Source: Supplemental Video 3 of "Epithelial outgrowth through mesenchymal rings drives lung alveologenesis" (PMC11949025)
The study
The authors cut living precision-cut lung slices, 300–400 µm thick, from neonatal mice and film them for up to 2–3 days with a single-objective light-sheet microscope (SOPi), to follow how cells behave while alveoli form.

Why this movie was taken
It is part of the description of the alveolar mesenchyme. Slices are from mT/mG;Pdgfra-Cre mice, most likely at postnatal day 5, with no drug indicated. Green is membrane GFP in Pdgfra-traced cells (alveolar myofibroblasts); magenta, where shown, is membrane tdTomato in cells without Cre recombination. The movie seems to join more than one sequence: it opens with two panels labelled "3D" (volume rendering) and "2D plane" (single optical plane), apparently of the same area, with white arrows at matching positions, and ends with one two-colour 3D view. That last view has a 20 µm scale bar and a clock that appears to read 09:40:00 (h:min:s); the interval between frames is not stated.

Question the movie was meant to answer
How are the Pdgfra-traced cells arranged in three dimensions compared with a single plane, and do they move or change arrangement over time?

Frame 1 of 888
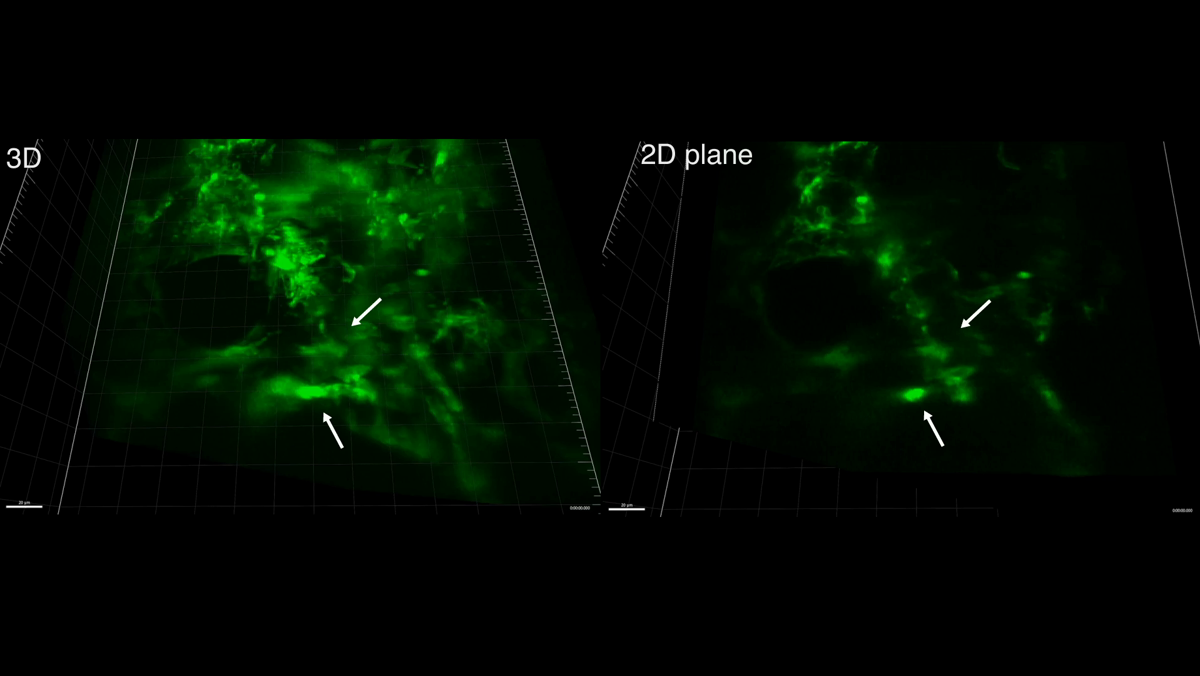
In the neonatal mouse lung, probably around postnatal day 5, alveoli form as ridges called secondary septa grow into the saccular airspaces and subdivide them. From other work, epithelial PDGF-A supports PDGFRA-positive myofibroblasts at the septal edges, where they lay down elastin and generate tension beneath the epithelium and beside capillaries. Cre activity in the Pdgfra lineage permanently switches these cells to membrane GFP, so the signal marks ancestry and cell outline, not current PDGFRA level or contraction, and could include other Pdgfra-derived fibroblasts. The unlabelled epithelium, endothelium and immune cells are not shown here.

At the start, the traced cells already form an uneven, branched mesenchymal scaffold. In the volume, tufts of fine processes join elongated strands, and a rounded, GFP-poor space with labelled cells along part of its border is probably an airspace. In the single plane, the same mesenchyme breaks into isolated spots and short segments; at the lower arrow, an extended band of cell material shrinks to a compact patch. Much of the apparent separation therefore reflects processes leaving the plane, although depth projection can also make unconnected cells seem joined. Live imaging can now test whether these cells migrate, rearrange or hold their positions.

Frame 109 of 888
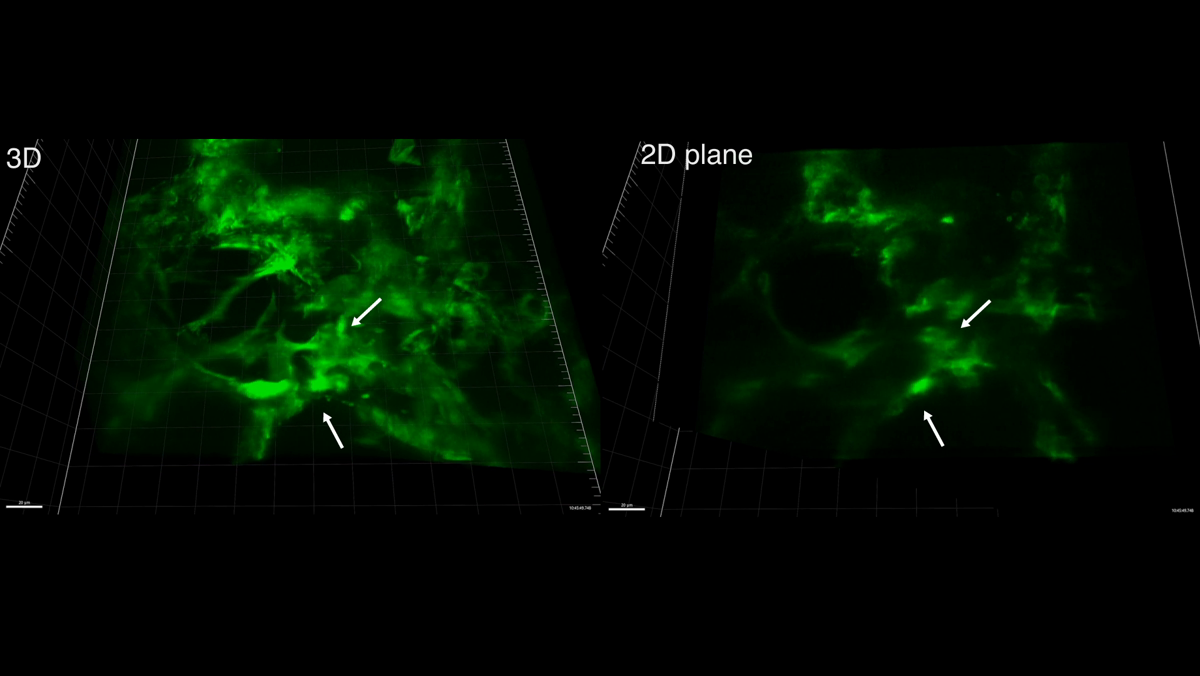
The traced mesenchyme changes locally while its overall scaffold stays in place. Over almost 11 hours by the clock, the largest change comes early: a bright cell body, or tight cell group, emerges within the tuft beside the rounded space, and a process roughly 60 µm long then reaches from it over that space. The fine tuft processes remain around the body. The process was probably already there and came into the imaged depth: its far end is visible first, and most of its length appears between consecutive volumes about 20 minutes apart, at a little over an hour, which does not look like a tip growing outward. It then persists. Because the single plane still shows the space as open, it probably runs along the wall above or below that plane.

Later changes are slower. Near the lower arrow, the continuous band separates into a compact, bright cell body and a neighbouring cluster, with thin strands around the gaps between them. In the plane, scattered spots between the arrows become a more connected group. Actomyosin tension and process remodelling could draw these cells together, but contraction is not measured. The edges of the imaged volume also move most in the first five hours, so settling or drift could bring other cells into view; long-range migration is not shown.

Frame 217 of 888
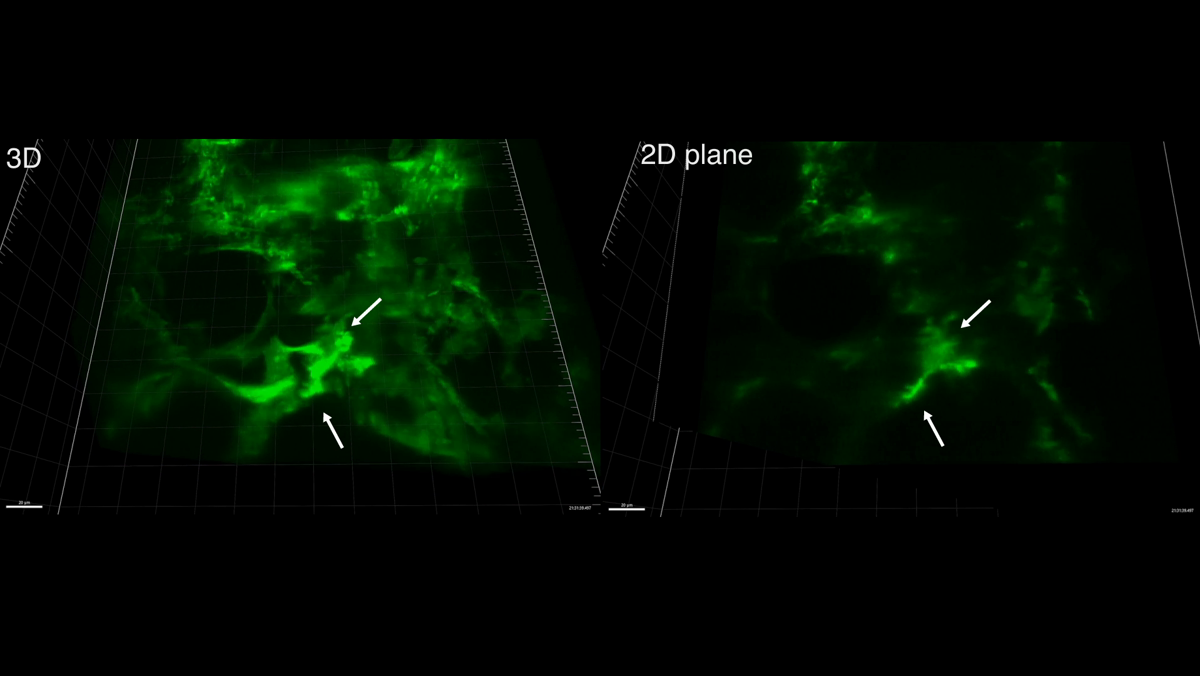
The traced cells between the arrows are drawing together into a thick, continuous cord, over a little under 11 hours by the clock. The cluster gradually consolidates into an elongated band, and an upper bridge links it to the neighbouring bright cell body, leaving a small GFP-poor gap between them. That gap may hold unlabelled epithelium or a capillary, or be a small airspace. The plane cuts mainly the band, as an oblique strand, and misses most of the arrangement around the gap. Cell spreading, closer contact and actomyosin shortening could all produce this, though rising brightness alone could exaggerate it.

Beside the rounded space, the star-shaped cell or group shrinks and its long process fades, so its earlier persistence was temporary. The middle of the process goes dark first, at about 16 to 17 hours, while its far end stays visible for hours longer. That is not a tip drawing back toward the cell body; it better fits the process leaving the imaged depth, or thinning and losing signal along its length. The space stays open and the wider scaffold holds, favouring local remodelling over long-range migration.

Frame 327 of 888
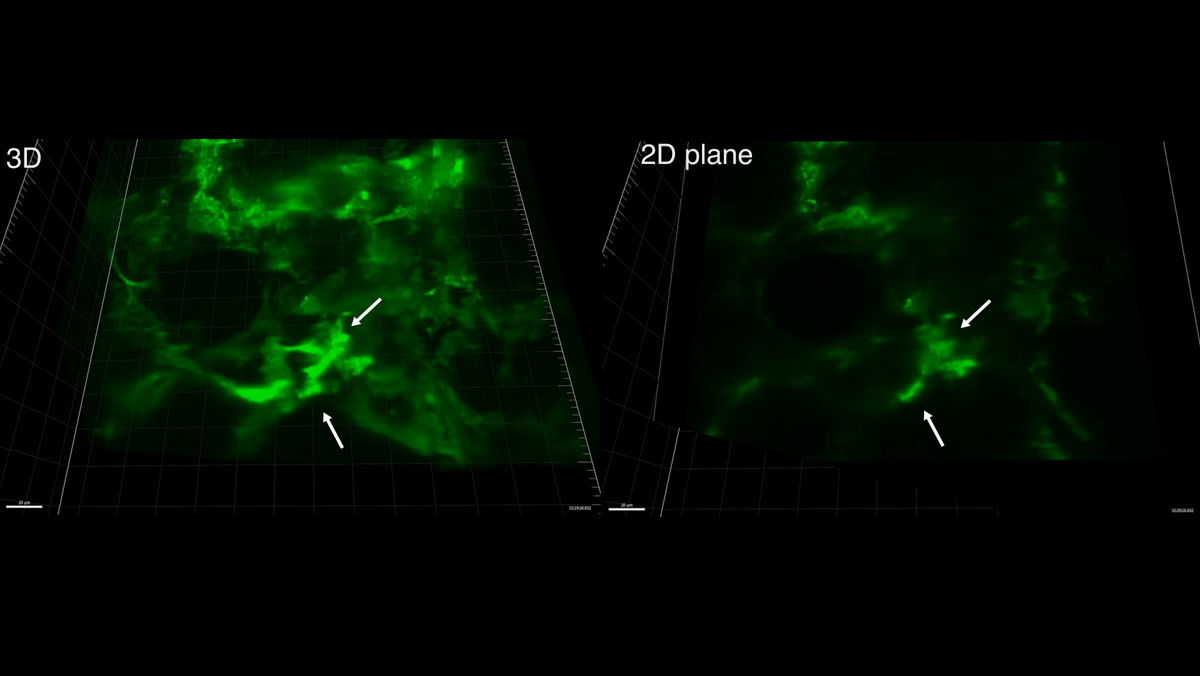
The cord of traced cells is now mostly being held rather than built. Over about another 11 hours by the clock, it stays continuous between the arrows in the volume, so the earlier consolidation lasts. Its upper bridge to the neighbouring bright cell body also remains, and so does the side limb that carries the bridge. The GFP-poor gap they enclose does not close; late in the interval it opens slightly wider beneath the bridge as the edge of the cord there draws back. Slow process shortening or shifting cell contacts could do this; tension is still not measured.

In the plane, the strand stays thick at first, then thins and nearly breaks late, although the volume shows no matching break. The cells have probably tilted or shifted slightly through the plane rather than separated.

Around the rounded space, a thin curved process appears on the outer border and persists, while the strand on the side facing the cord fades. Fibroblast processes may be remodelling along the wall, though tissue drift in depth could contribute. No cell visibly migrates far.

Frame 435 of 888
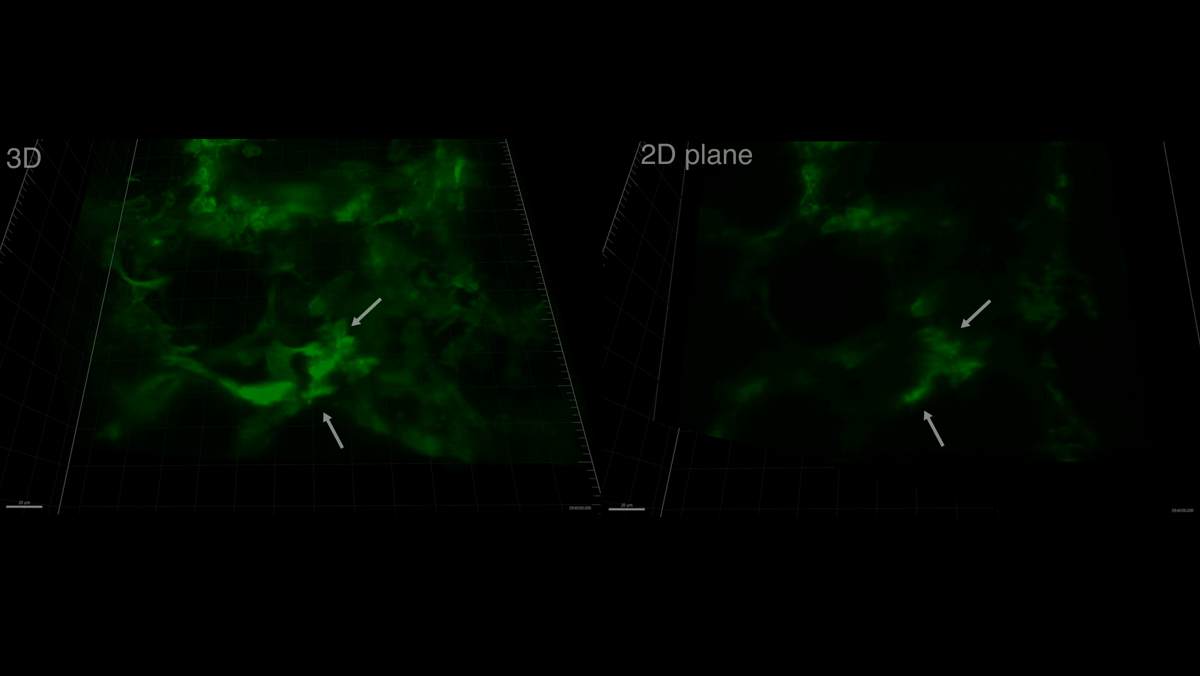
The traced cells are holding their network while adjusting how they contact one another. The cord between the arrows persists to the end of this sequence, at 39 hours 40 minutes by the clock. Its bridge to the neighbouring bright cell body also lasts. The cord broadens beside the gap they enclose and fills the notch beneath the bridge, so the gap becomes smaller and rounder but stays open; its earlier widening was not the start of a separation. That cell body's long process along the lower wall of the rounded space becomes thicker and more continuous.

In the plane, the thinned lower limb of the strand recovers early, then weakens again, which supports tilting through the plane over breakage.

The wall strand facing the cord sharpens again, and a faint rim appears around the space in the plane. Because these changes come together, a small depth shift probably explains part of them, including the strand's earlier fading, alongside any process growth. The final dimming is a video fade, since the arrows dim too, not GFP loss. Together, these cells favour local remodelling over long-range migration.

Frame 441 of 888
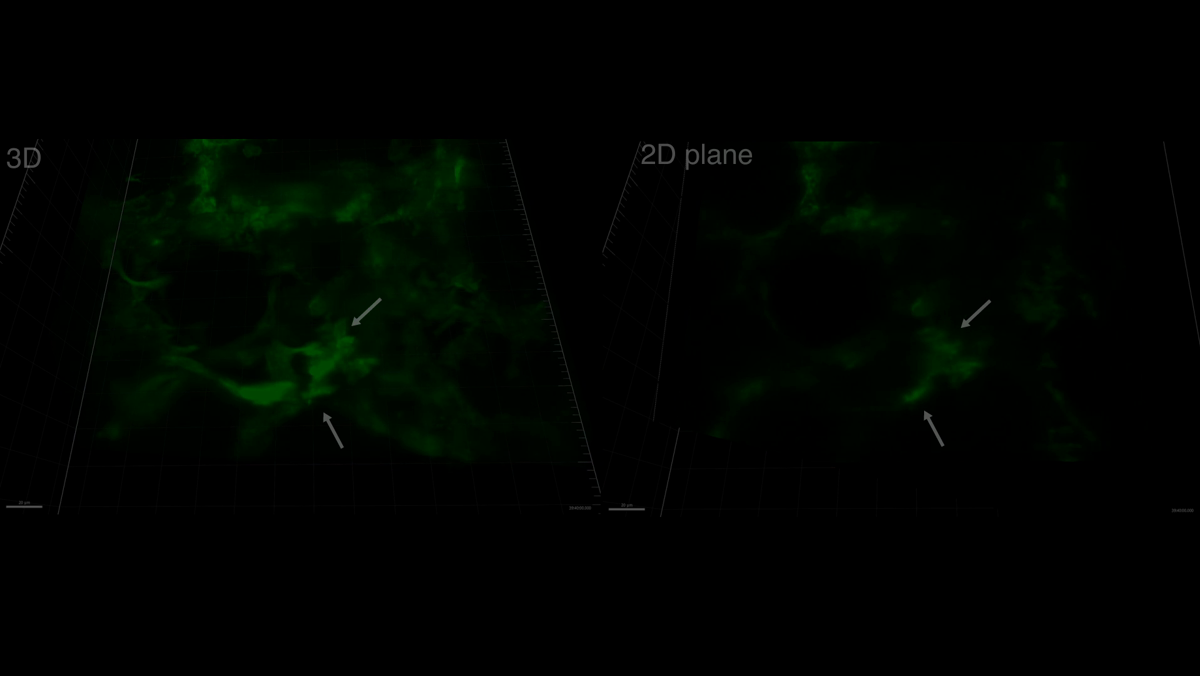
The traced cells give no new information here. The clock has already stopped at 39 hours 40 minutes, and the last recorded volume is simply held while the cells, arrows and labels dim together. Their stillness is therefore not evidence that the network is stable, and the lower signal says nothing about GFP loss, bleaching or cell death.

That last volume does show the local network built earlier still in place: the cord, its bridge to the neighbouring bright cell body, the rounded gap between them and the long process beneath the rounded space. In the plane, the cord remains an oblique strand, while most of the neighbouring cell body and its long process are missing, so a single section still under-represents how these cells connect. Whether they are physically joined, or pulling on each other, cannot be told from membrane GFP alone.

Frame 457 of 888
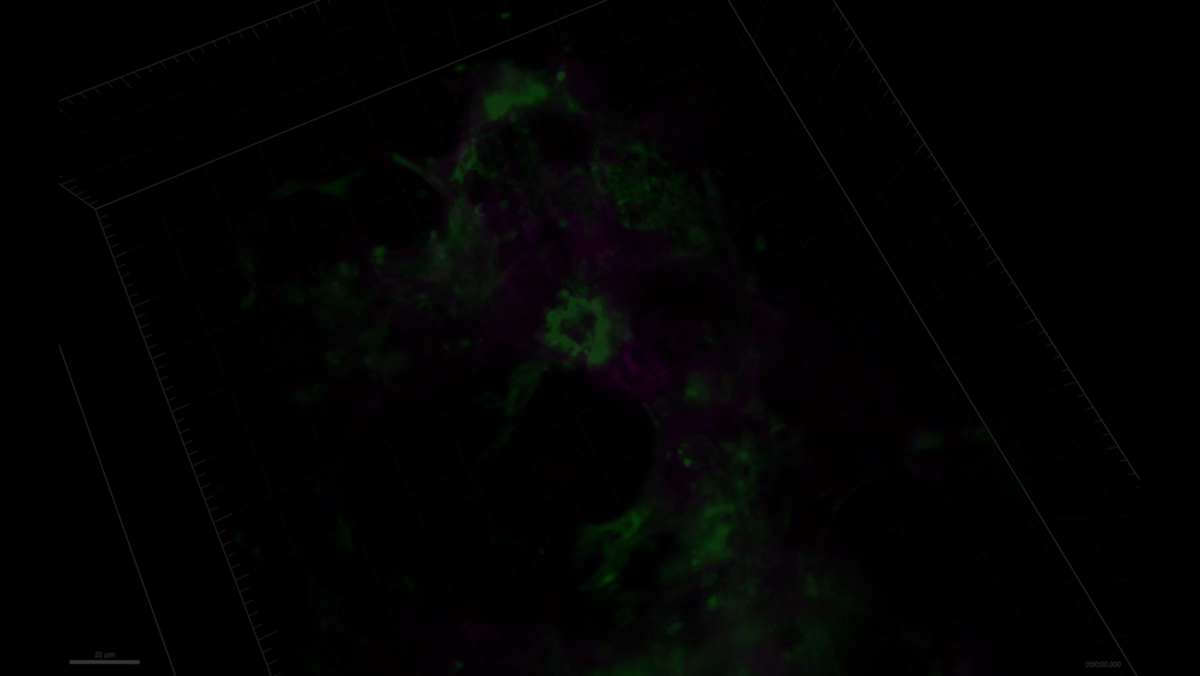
The movie now turns to a different view, with its clock apparently restarted at zero, so the differences are not a response of the earlier cells. Here the Pdgfra-traced cells form a closed ring, roughly 20 µm across, around a small GFP-poor centre. From other work, alveolar myofibroblasts encircle alveolar openings, where actomyosin and elastin can narrow the mouth like a purse string; this ring is probably such an entrance, although a collar around a small vessel would look similar. Contraction cannot be judged from one moment.

A larger dark space, probably an airspace, lies beside the ring, with traced strands along parts of its border. Membrane tdTomato reveals Cre-negative cells packed around the ring and between traced patches, so some GFP-poor gaps here are cellular tissue, not air. These cells could be epithelial, endothelial or immune. Both signals are dim, probably because the video is fading in, so faint tdTomato does not mean few unrecombined cells.

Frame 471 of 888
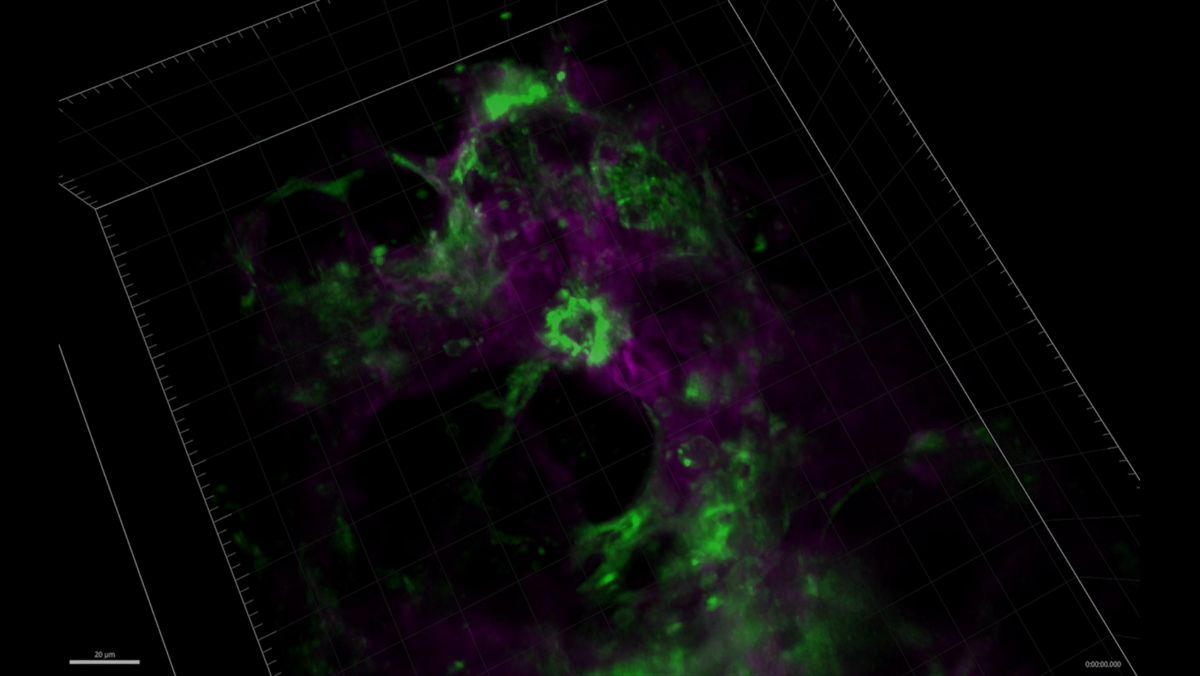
The cells have not changed: the clock still reads zero, every structure holds its position, and the box and scale bar brighten along with both membrane signals, so this is the video fading in rather than GFP or tdTomato increasing. It does show the starting anatomy more fully.

From beside the ring, the Pdgfra-traced cells send a tapering strand along or across the neighbouring dark region, which therefore may be two adjoining airspaces rather than one. The strand could be the edge of a septum between them, or a process on the wall at another depth. Cre-negative cells, marked by tdTomato, form a nearly continuous tissue around the ring, with elongated folds pressed against one side, so the ring is embedded in septal tissue.

In the wall nearby, a rounded body about 10 µm across contains bright GFP spots. It may be a macrophage holding engulfed GFP-labelled membrane, or a rounded traced cell with internal vesicles.

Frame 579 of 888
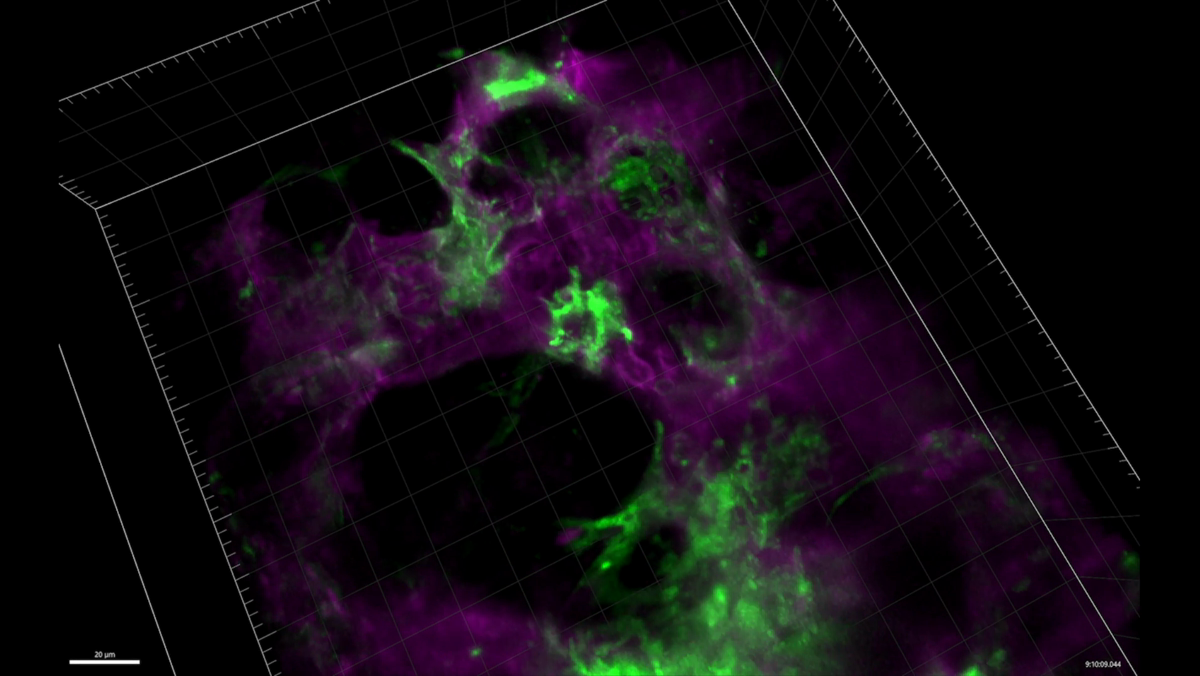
The Pdgfra-traced ring cells are changing from a compact collar into a spiky, looser one over about 9 hours by the clock. The ring stays in place and keeps its open centre, so a purse-string closure is not seen. Its smooth, thick band holds for the first few hours, then becomes uneven and sends short processes outward. By about 7 hours a bright protrusion points toward the Cre-negative folds and persists. Actin-driven extension probably shapes these processes, perhaps as the cells probe neighbouring septal tissue.

Beside the ring, a rounded cavity gradually emerges, bordered by traced and tdTomato-labelled cells, while another clears nearer the bright traced patch at the top. A traced meshwork between them condenses into a smaller cluster. These could be airspaces enlarging as septal cells rearrange, but the strand across the large airspace fades at the same time, and peripheral tdTomato rises. A shift in depth or signal could therefore explain part of this. That airspace now looks like one, weakening the earlier suggestion of two.

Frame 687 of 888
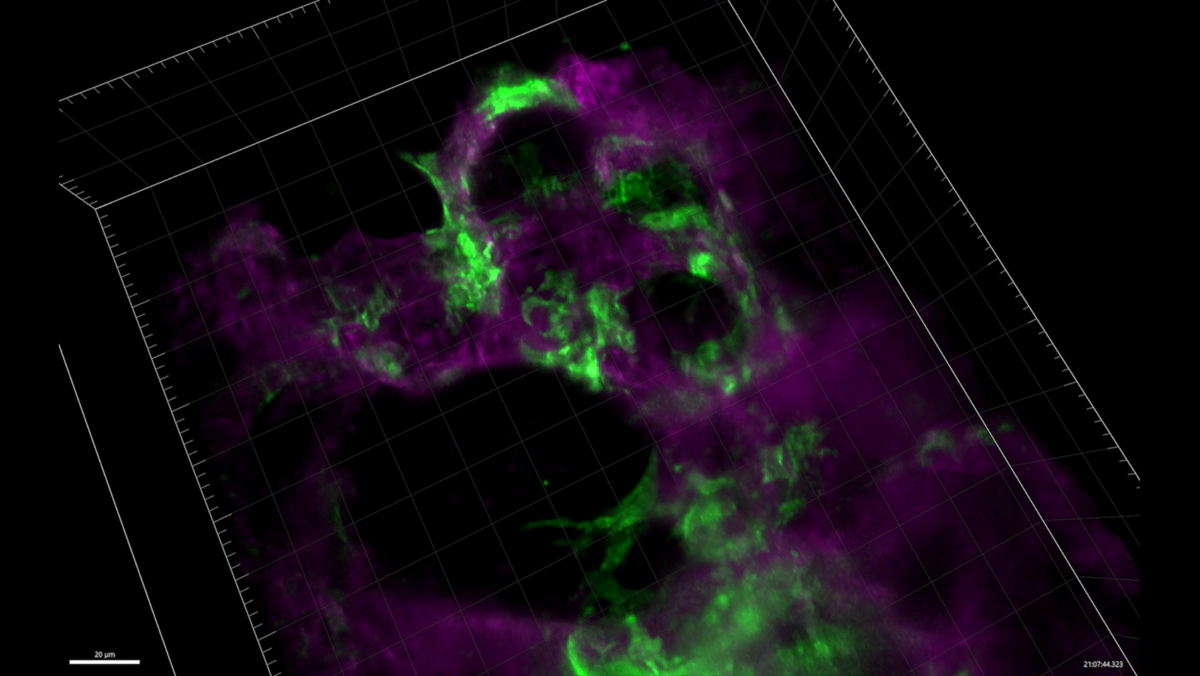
The Pdgfra-traced ring cells spread and reshape into an open network over about 12 hours by the clock, while staying in the same septum. Protrusion comes first: by about 11.5 hours, while the ring's centre is still open, a process extends roughly 7 µm toward the neighbouring traced patch, and it then branches and bends. The original centre becomes hard to find only at about 15 hours. By about 19 hours the process curves around a new GFP-poor pocket, and the opposite end of the group extends to the edge of the large airspace. The group's overall footprint ends up roughly a third larger although its traced area hardly changes, the reverse of purse-string narrowing, so my reading of the ring as an alveolar entrance is now weaker. A process with an advancing tip suggests actin-driven protrusion; changing adhesions probably let the rest loosen.

The cavity beside the ring becomes rounder and clearer, with more traced material along its rim. At the top, the small and larger cavities become one as the strand between them disappears, while the traced patch beside them compacts. Septal cells may be reshaping these airspaces, but distant structures also change together, so a depth shift probably contributes. No traced cell clearly migrates far.

